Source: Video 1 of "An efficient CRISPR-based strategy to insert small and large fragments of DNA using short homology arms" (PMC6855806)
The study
The authors test ways of making donor DNA with short (100 nt) homology arms for CRISPR knock-in, in cultured Drosophila cells and in flies. In the cell part, a single-stranded donor carrying superfolder GFP (sfGFP) as an artificial exon is electroporated with a gene-specific guide RNA into S2R+ cells stably expressing Cas9; GFP-positive cells are sorted singly and grown as clones.

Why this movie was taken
It follows one of these knock-in lines live, in which the protein Polo is tagged with sfGFP at its own gene. Green is Polo-sfGFP. The parental line also carries mCherry-tagged Clic, but only a green signal is visible in the first and last frames. Single panel, many cells in the field, no drug treatment described. Automated confocal microscope; the methods give a 60x objective and one image every 30 s over 2 h for time-lapse videos. About 240 of the file's 360 frames are distinct, which fits. No clock or scale bar is visible in the frames supplied.

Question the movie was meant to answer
Where is tagged Polo in living cells, and does its distribution change as cells go through the cell cycle?

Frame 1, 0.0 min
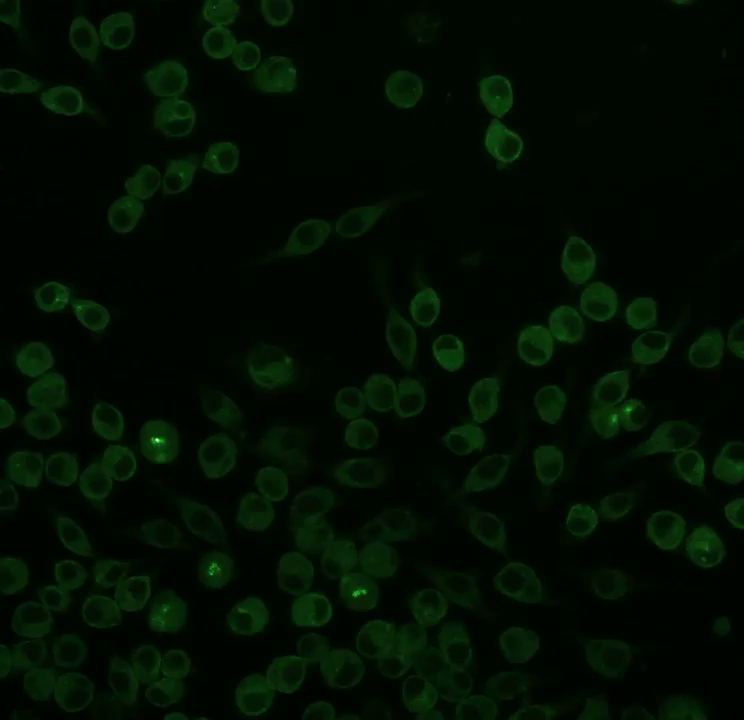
These are Drosophila S2R+ cells whose own polo gene carries an sfGFP exon, so the signal reports Polo kinase expressed from its native locus. From other work, Polo (the fly Plk1) has a kinase domain and a polo-box domain that docks onto proteins already phosphorylated by kinases such as Cdk1. Changing docking sites bring it to centrosomes, kinetochores and then the central spindle, where it promotes centrosome maturation, chromosome attachment and cytokinesis. The movie asks whether the tagged protein follows this itinerary in living cells.

The population is unsynchronised and mostly in interphase: in most cells Polo is spread through the cytoplasm and largely kept out of the nucleus, which appears as a dark oval. In fly cells, microtubule-bound Map205 is known to help hold interphase Polo in the cytoplasm. A few rounded cells without a dark nucleus have instead concentrated Polo into bright central foci, as expected in mitosis. One holds a cluster of separate dots, probably kinetochores in prometaphase; two have tighter, elongated groups, perhaps chromosomes nearing alignment. Two touching cells with bright patches near their contact may be finishing division. Without DNA, centrosome or kinetochore markers, these stages are inferences that later frames can test.

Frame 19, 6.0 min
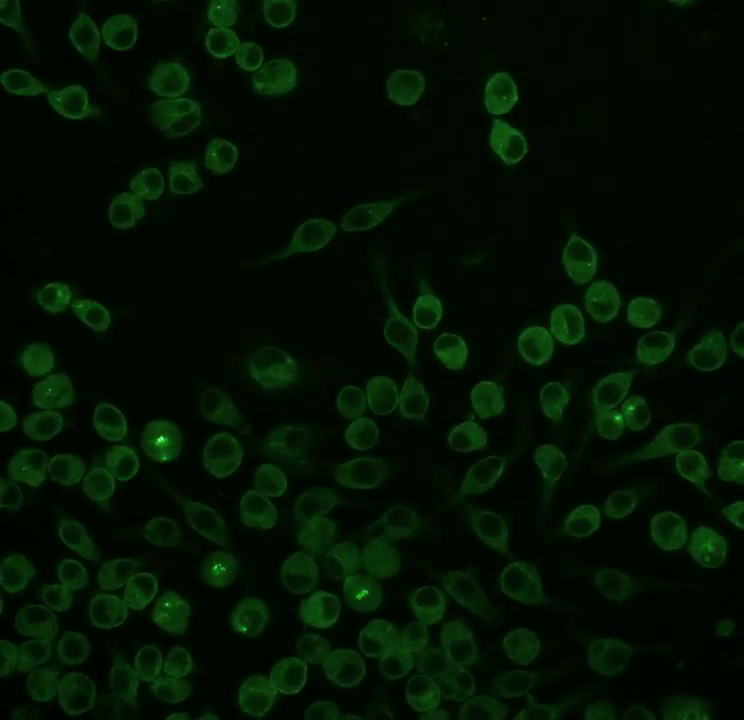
The three mitotic cells are still before anaphase: each keeps its concentrated Polo foci for the whole six minutes, and the foci rearrange without separating into two sets. The dotted cluster shifts and looks somewhat more compact, while one elongated group tilts within its cell. This fits kinetochores being moved by spindle microtubules while attachments form, with Polo still docked there. From other work, the spindle checkpoint delays anaphase until attachment is complete; it is not visible here.

A nearby cell that still has a dark nucleus gains a bright spot at the nuclear edge, distinct by about 3 min and stronger by 6 min. Polo is probably accumulating on a centrosome as the cell approaches mitosis, although a centrosome moving into the focal plane would look similar. The touching pair keeps its patches near the contact, compatible with late division but not proof. Cytoplasm brightens slightly across the field, so this is more likely a focus or exposure change than new Polo synthesis.

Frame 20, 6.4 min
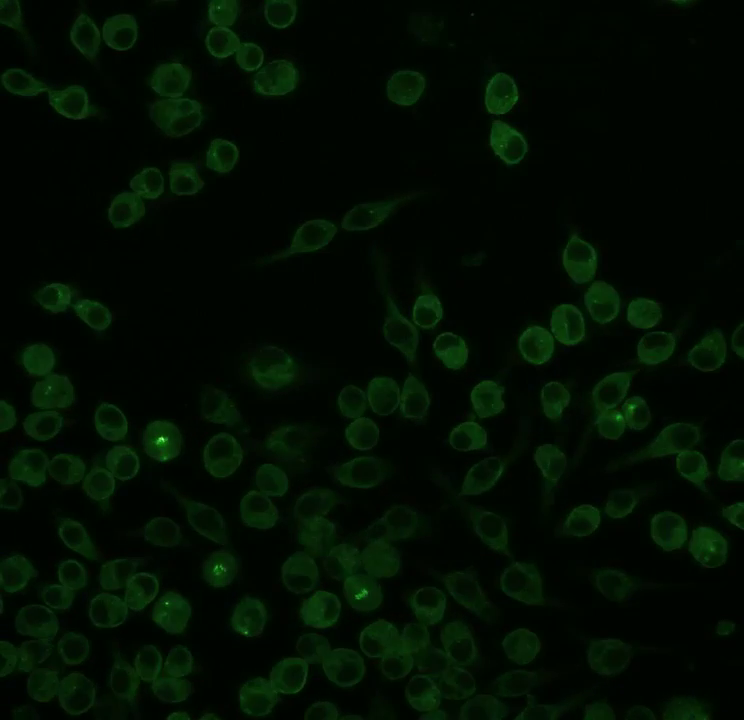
The mitotic cells have not changed stage in this half minute. All three keep Polo concentrated in a single central group, with no separation into two sets, so none shows anaphase. Individual foci in the dotted cluster shift slightly relative to one another, compatible with kinetochores still being moved by microtubules, though a small focus change could contribute. In other cells Plk1 exchanges at kinetochores within seconds to tens of seconds, so foci this persistent probably mean that the docking sites remain phosphorylated, rather than that the same Polo molecules stay bound.

In the largest mitotic cell, Polo also marks a smaller spot between the central group and the cell edge in both frames, probably a spindle pole. The cell with the nuclear-edge spot keeps it and its darker nucleus, so mitotic entry there is still unproven. Cytoplasmic signal dims across the field, supporting the view that the earlier brightening was optical rather than new Polo.

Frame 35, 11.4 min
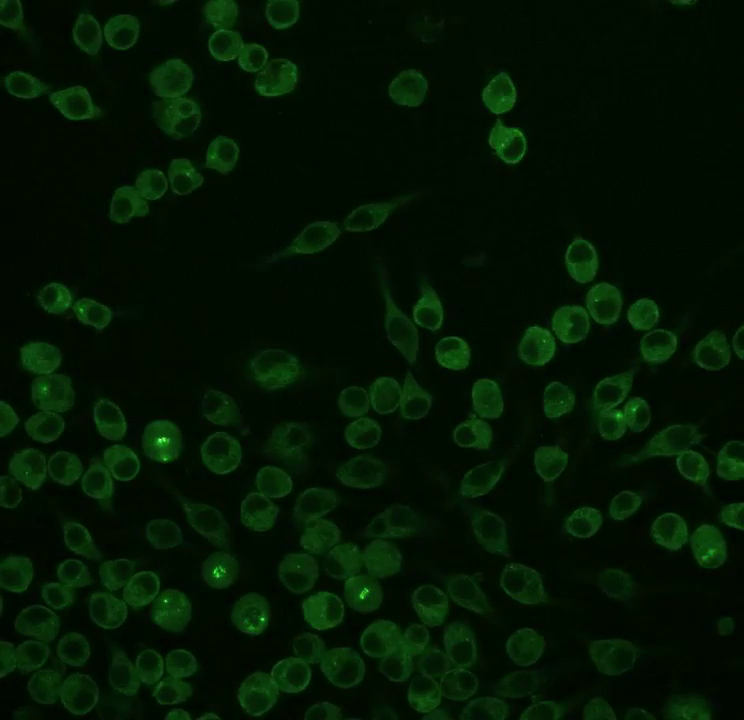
The cell with the nuclear-edge spot is now probably entering mitosis, because Polo is gathering inside its nuclear region as well as at the edge. Faint internal dots appear around 8.7 to 9.7 min and are clear by 11.4 min, while the brightest spot becomes stronger and lies further round the nucleus. The dots probably mark kinetochores and the bright spot a centrosome. Such a pattern fits late prophase: in fly cells, phosphorylation by Aurora B is known to free Polo from Map205 and promote its nuclear import before the envelope opens. Part of the nucleus still looks darker than the cytoplasm, so complete envelope breakdown is not shown. Several spots arising in sequence make a single centrosome drifting into focus an unlikely explanation.

The three earlier mitotic cells remain before anaphase. Their foci still rearrange without splitting into two sets, and the largest keeps its polar spot, compatible with continuing attachment and alignment.

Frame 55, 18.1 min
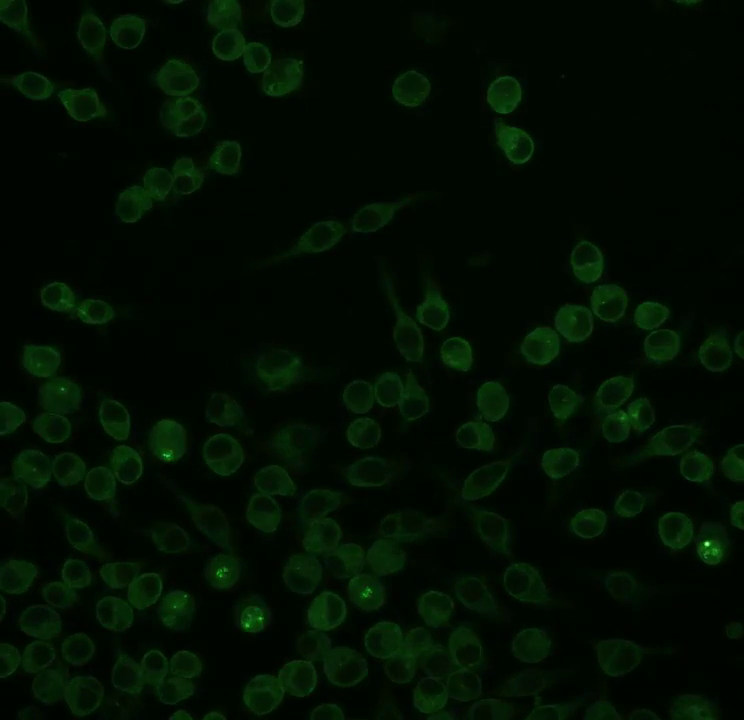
The largest mitotic cell enters anaphase at about 15.5 min. Its Polo foci resolve into two parallel rows by 15.0 to 15.4 min, and the rows move apart along the line to the polar spot by 16.0 to 16.7 min. The nearer set then closes on that pole and is a compact patch there by 18.1 min, as the cell lengthens slightly. This is what sister kinetochores drawn poleward after cohesin cleavage would do. The other set is followed only to about 16.7 min and then fades from view, with a faint haze at the opposite end by 18.1 min, probably because the spindle is tilted through the focal plane.

The prophase cell has moved further into mitosis: two strong spots and more internal dots appear, and its nuclear region is now brighter than the surrounding cytoplasm. The cell at the far right edge of the group follows the same course from about 13.7 min, ending with a bright nuclear region in dim cytoplasm. This contrast suggests that existing Polo moves into the nucleus rather than new protein being made. A neighbour to the first prophase cell also gains fainter dots, perhaps an earlier stage. The other two mitotic cells have not split their foci.

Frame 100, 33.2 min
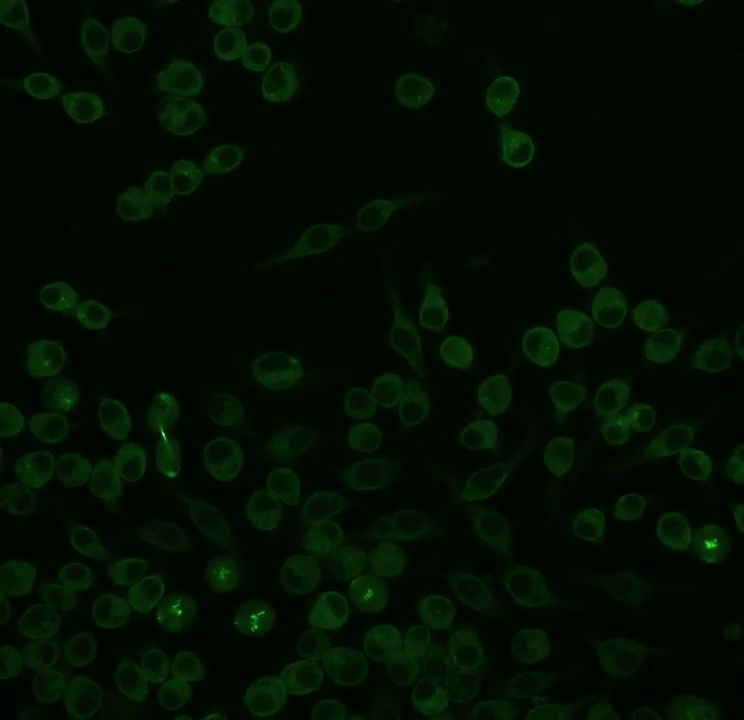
The largest mitotic cell completes anaphase and furrows, and its Polo moves from kinetochores and poles to the division site. By about 20.4 min Polo marks both ends of the lengthening cell, so the set lost from view has reached the opposite pole. Faint equatorial marks appear at about 21.7 min, a band accompanies furrowing by 23.1 min, and its two bright lobes, side by side across the waist at 25 to 26 min, merge into a thin bridge by 28.2 min. This is probably the central spindle compacted by the furrow into a midbody. In Drosophila cells, Polo needs the PRC1 relative Feo and its partner Klp3A to reach the midzone (PMC1894651); in human cells, Plk1 there promotes RhoA activation through Ect2. Polar spots persist and a small dark nuclear region re-forms in one daughter, but the bridge shows no separation.

The first prophase cell's dots gather into an elongated array, and its nuclear contrast fades, as expected after nuclear envelope permeabilisation and chromosome congression. Its neighbour and the far-right cell follow. Another cell, near the dividing one, enters mitosis at about 20 to 24 min as bright foci fill its nuclear region. The two long-standing mitotic cells still have not split their foci after 33 min, perhaps held by the checkpoint.

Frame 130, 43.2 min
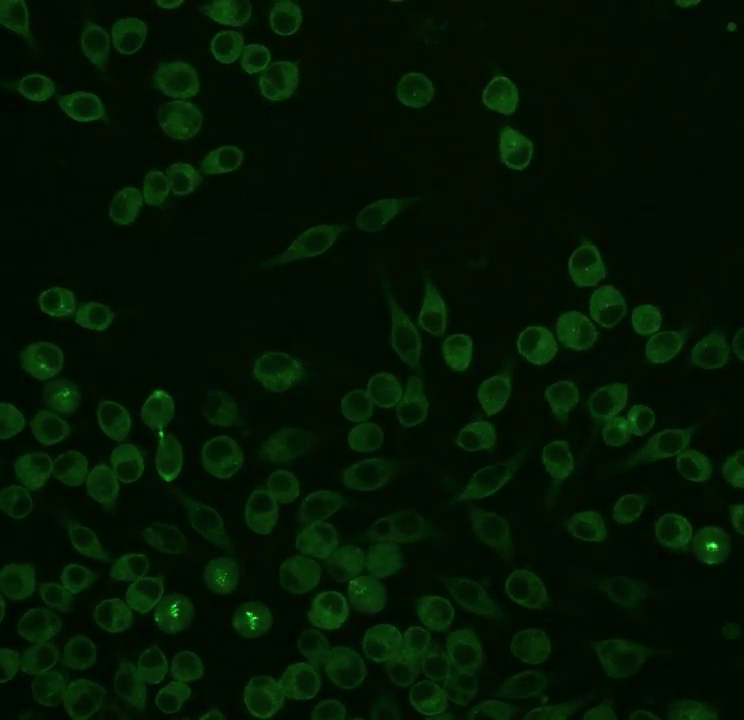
The dividing cell is maturing its intercellular bridge: Polo, spread along a thin rod at 33.2 min, contracts into a short bright spot between the daughters by about 40 min, then begins to dim slowly. This is probably the antiparallel microtubule bundle being compacted into a midbody. In human cells, Plk1 must leave the midbody before Cep55 can recruit the abscission machinery; flies lack Cep55, so persistence here shows only that docking sites remain. The bridge stays closed up but unsevered, and both daughters keep a Polo spot at the end farthest from it, probably the centrosome.

Elsewhere, no cell clearly separates its foci into two sets. The far-right cell's foci form a tighter group, compatible with chromosome alignment. The two long-standing mitotic cells change together: from about 41 min both lose their compact central group as the foci spread into weaker dots, and in one the dots drift toward a spot at the cell edge by 42.5 to 43.2 min. That cell may be starting anaphase along a tilted spindle; the other may be doing the same or still aligning its chromosomes. Beside the cell that entered mitosis earlier, another cell strengthens a spot at the edge of its dark nucleus, probably a centrosome gaining Polo before mitosis.

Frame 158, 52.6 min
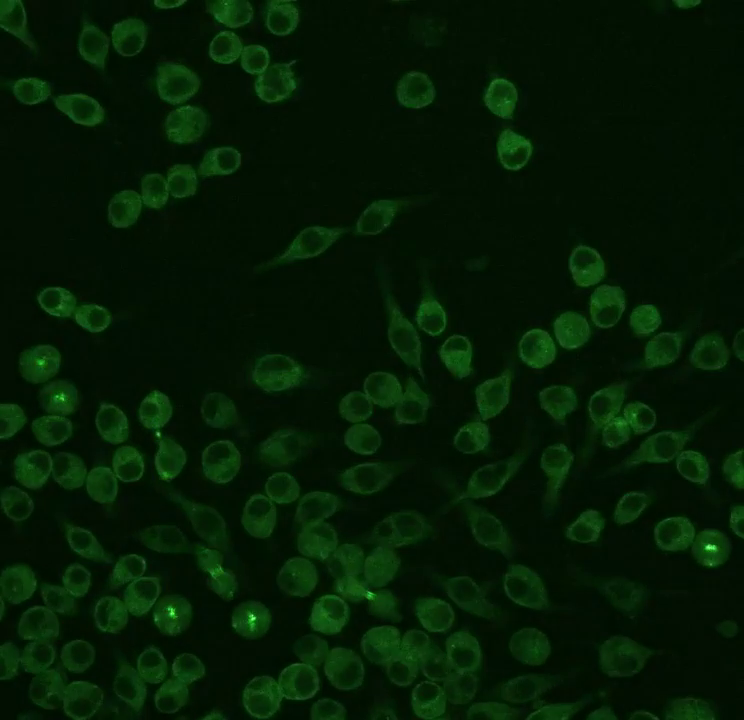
The two long-standing mitotic cells enter anaphase and begin cytokinesis almost together, repeating Polo's move from kinetochores to the division site. Their spread foci move poleward between about 43 and 45 min, gather into a patch at one pole by 46.5 min, and are matched by only faint spots on the other side. This makes the earlier loosening of their foci more likely the start of separation along tilted spindles than poor alignment. Both cells lengthen by 48.5 to 49.6 min, with Polo otherwise mostly diffuse. By 52.6 min both are furrowed, with short bright streaks of Polo across the waist, probably the microtubule bundles of the central spindle. Poleward movement to midzone takes about seven minutes, much like the first division. Loss of Cdk1 activity after cyclin B destruction probably drives this change in docking.

Another cell enters mitosis beside one already marked. Its spot at the nuclear edge stays bright, dots appear inside the still dark nucleus from about 47.5 min, and the dark region has almost gone by 52.6 min. As in the first prophase cell, Polo probably enters the nucleus and docks at kinetochores before the envelope is fully open.

The earlier mitotic entrants keep unsplit foci. The first division's midbody spot shrinks and dims, and its polar spots weaken, but the daughters still look connected.

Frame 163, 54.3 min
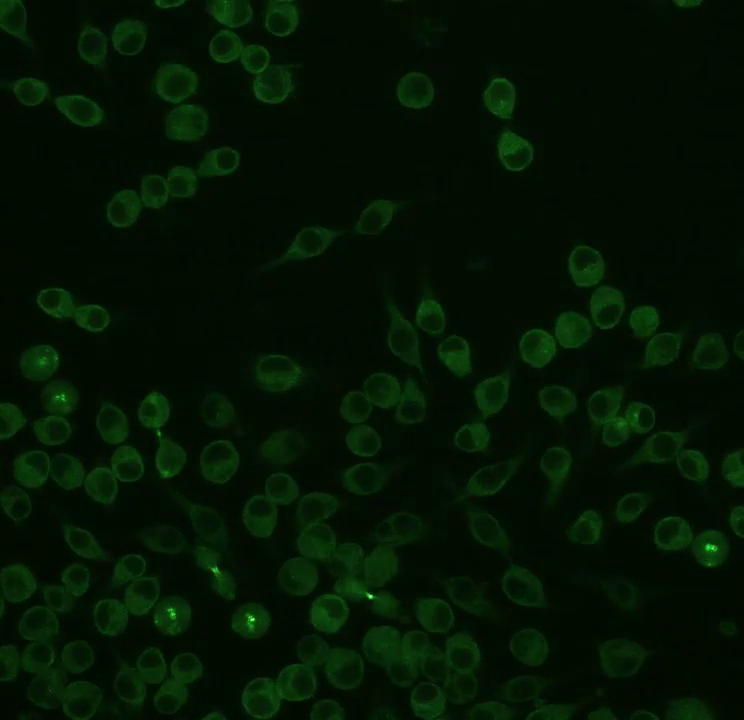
The two dividing cells are tightening their furrows, gathering Polo into narrower structures at the division site. In one, separate parallel streaks across the waist draw together by 53.6 min into bundles that are pinched in the middle and splay toward each daughter. In the other, the streaks have already merged into a compact bright spot by about 53.3 min, so it is slightly ahead. Actomyosin constriction is probably pressing antiparallel central-spindle bundles together. The site stays bright while cytoplasm dims across the field, so Polo is probably being packed together or retained there rather than newly made. In other fly work, Polo interacts with the centralspindlin subunit RacGAP50C and helps localise the cytokinesis machinery, which would suit this placement.

The first division's daughters remain joined by a Polo-marked midbody. The earlier mitotic cells keep unsplit foci. The cell that was in prophase loses the last of its dark nuclear region by about 53.5 min, leaving a central spot and smaller dots in evenly bright surroundings, as expected once the nuclear envelope becomes permeable.

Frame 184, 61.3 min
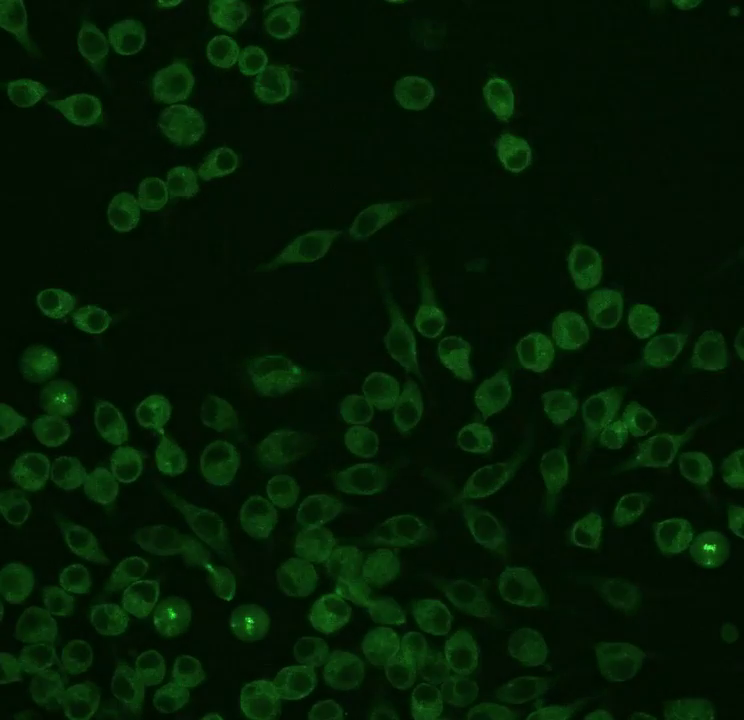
The two later divisions move into the bridge stage, with Polo at the division site becoming narrower and weaker while spots appear at the daughters' far ends. In one, the splayed bundles join into a single thin streak by about 56 min, and a spot at the distal tip of one daughter persists. In the other, the bright midzone spot fades over the same minutes and is barely visible by 61.3 min, with a distal patch showing from about 57 min. The distal spots are probably centrosomes, as in the first division. Nearby mitotic cells keep bright foci, so field-wide dimming cannot explain the midzone loss. Either Polo is released there or the bridge tilts out of the imaged plane; a single plane cannot decide, and the neck itself also blurs.

The first division's bridge dims further, yet its daughters still appear joined and both now have dark nuclei. The three brightly marked mitotic cells remain unsplit. In the far-right one, foci form a broader bar, perhaps an aligned plate. The cell that has just lost its dark nucleus holds two bright spots near 56 min, then a hazier region with small dots by 60 min. It has only begun prometaphase, so the fading is not anaphase and probably reflects spots moving through focus.

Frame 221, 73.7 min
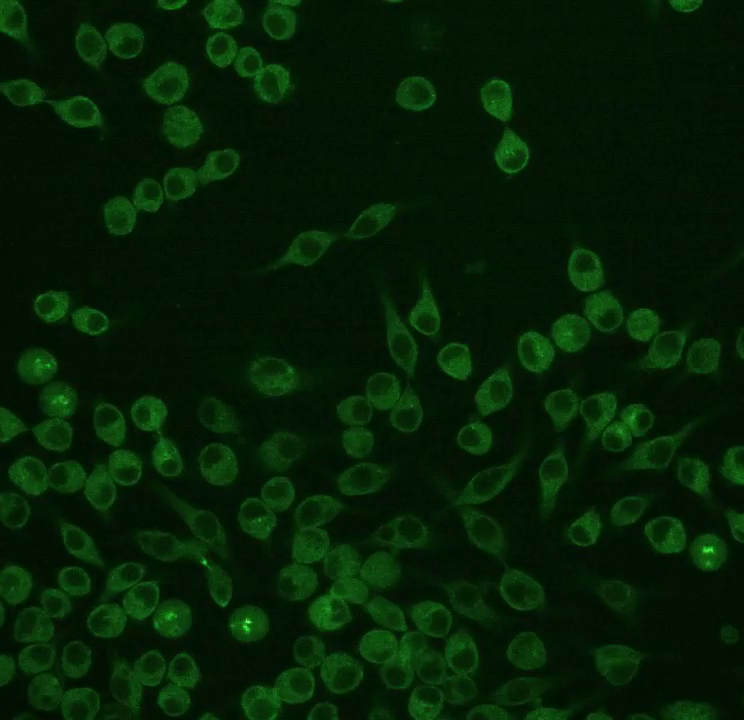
The two later divisions are moving from cytokinesis back toward interphase. In one, Polo along the bridge compacts from a streak at 61.3 min into a short focus by about 67.7 min, then weakens to a small spot, while the spot at one daughter's distal tip fades early. This probably reflects midbody compaction, with Polo leaving that centrosome or the tip leaving focus. This daughter shows a darker nucleus from about 67 min, as expected when a rebuilt envelope excludes Polo again. The other division keeps a narrow neck with little visible Polo. Neither bridge is visibly cut.

The most recent mitotic entrant gathers its small dots into a curved row beside a spot at the cell edge by about 65 min, probably kinetochores near a spindle pole, and these are still unsplit at 73.7 min. The three brightly marked mitotic cells also keep unsplit foci. They entered mitosis between about 9 and 20 min, as the two cells that were mitotic from the start divided near 50 min, and so have waited roughly an hour. In another fly cell line with tagged Polo, nuclear Polo peaks about 36 min before anaphase (PMC1894651). Anaphase here looks delayed, perhaps through the spindle checkpoint, though imaging stress could contribute.

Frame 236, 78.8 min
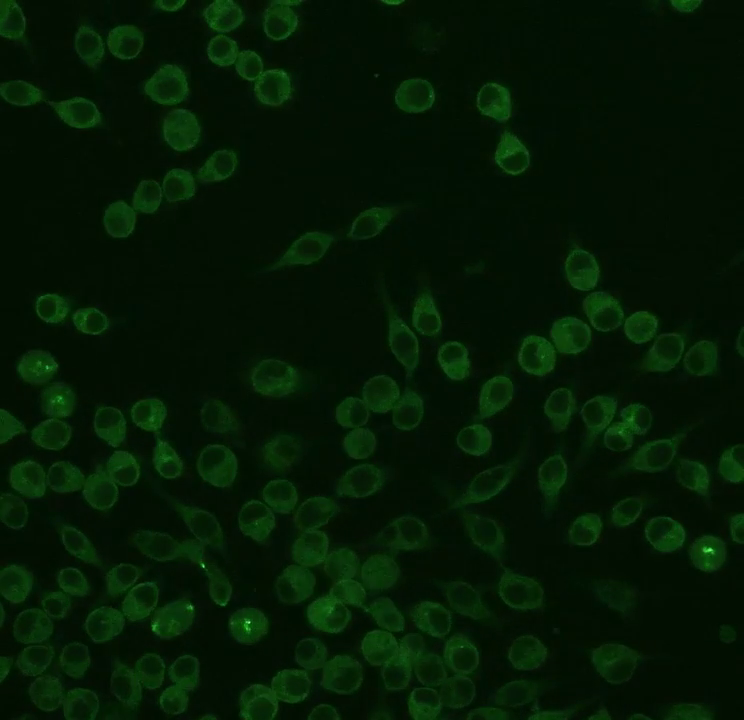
One of the three brightly marked mitotic cells, low in the group, enters anaphase, so its prolonged wait was a delay and not a permanent arrest. Its compact central Polo group loosens into an array stretched across the cell by about 74.5 min, is two sets by 75.5 min, and forms patches near opposite ends by about 77 min. By 78.8 min the cell has lengthened, with little Polo left at its centre. Sister kinetochores are probably being drawn to the poles after cohesin cleavage, with Polo at kinetochores and centrosomes merging into each patch. Both sets stay in view all the way to the poles, which the tilted earlier divisions did not allow. No furrow or equatorial Polo has appeared yet.

Its neighbour, just beside it, and the far-right cell keep unsplit foci, so each cell apparently times anaphase independently, as expected from a cell-autonomous checkpoint. The later division's bridge retains a compact Polo spot, probably the midbody, without visible severing.

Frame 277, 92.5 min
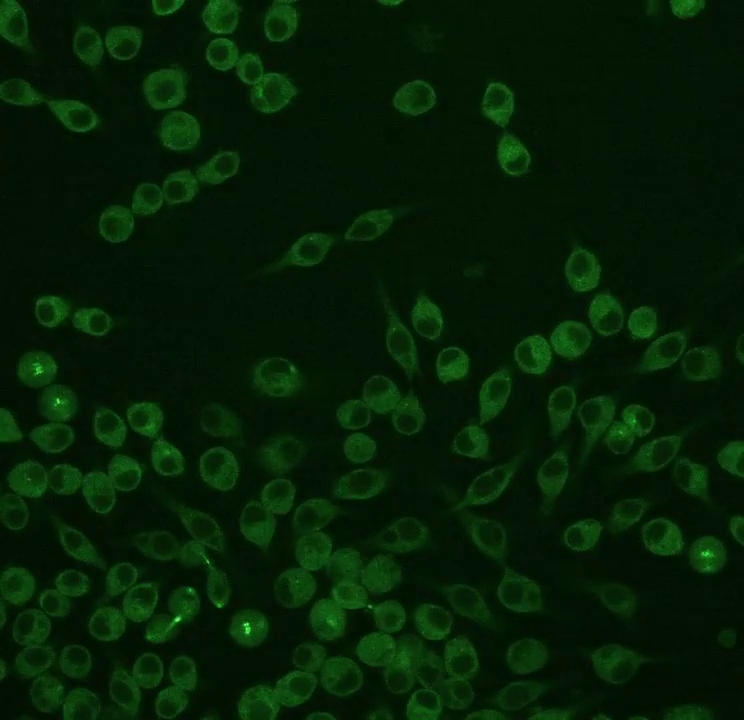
The cell that entered anaphase completes its furrow, and its Polo shifts from the poles to the central spindle, repeating the earlier divisions. At 81.1 min Polo still marks both ends of the lengthening cell. By 83.5 min short parallel streaks appear across the middle, and from 85.8 to 90.2 min the waist narrows as they gather into one bright streak. At 92.5 min a rod links two rounded daughters, probably microtubule bundles compacted by the furrow. One distal spot, probably a centrosome, remains. Its long wait therefore did not prevent normal Polo relocation.

The neighbouring mitotic cell holds its foci in a short bar, two or three blocks lined up almost at right angles to the direction of a faint polar spot. This fits kinetochores of different chromosomes side by side on an aligned plate, not sets moving to the poles. The far-right cell's foci also stay together.

One older bridge keeps its Polo spot until about 90 min, then shows a weaker streak, perhaps through tilt or focus rather than abscission. A spot is clear at one daughter's far tip, so its earlier fading was not permanent. The other older bridge, which had seemed to lose Polo, shows a compact spot again from about 88 min, so its midbody probably tilted out of focus instead of losing its docking sites.

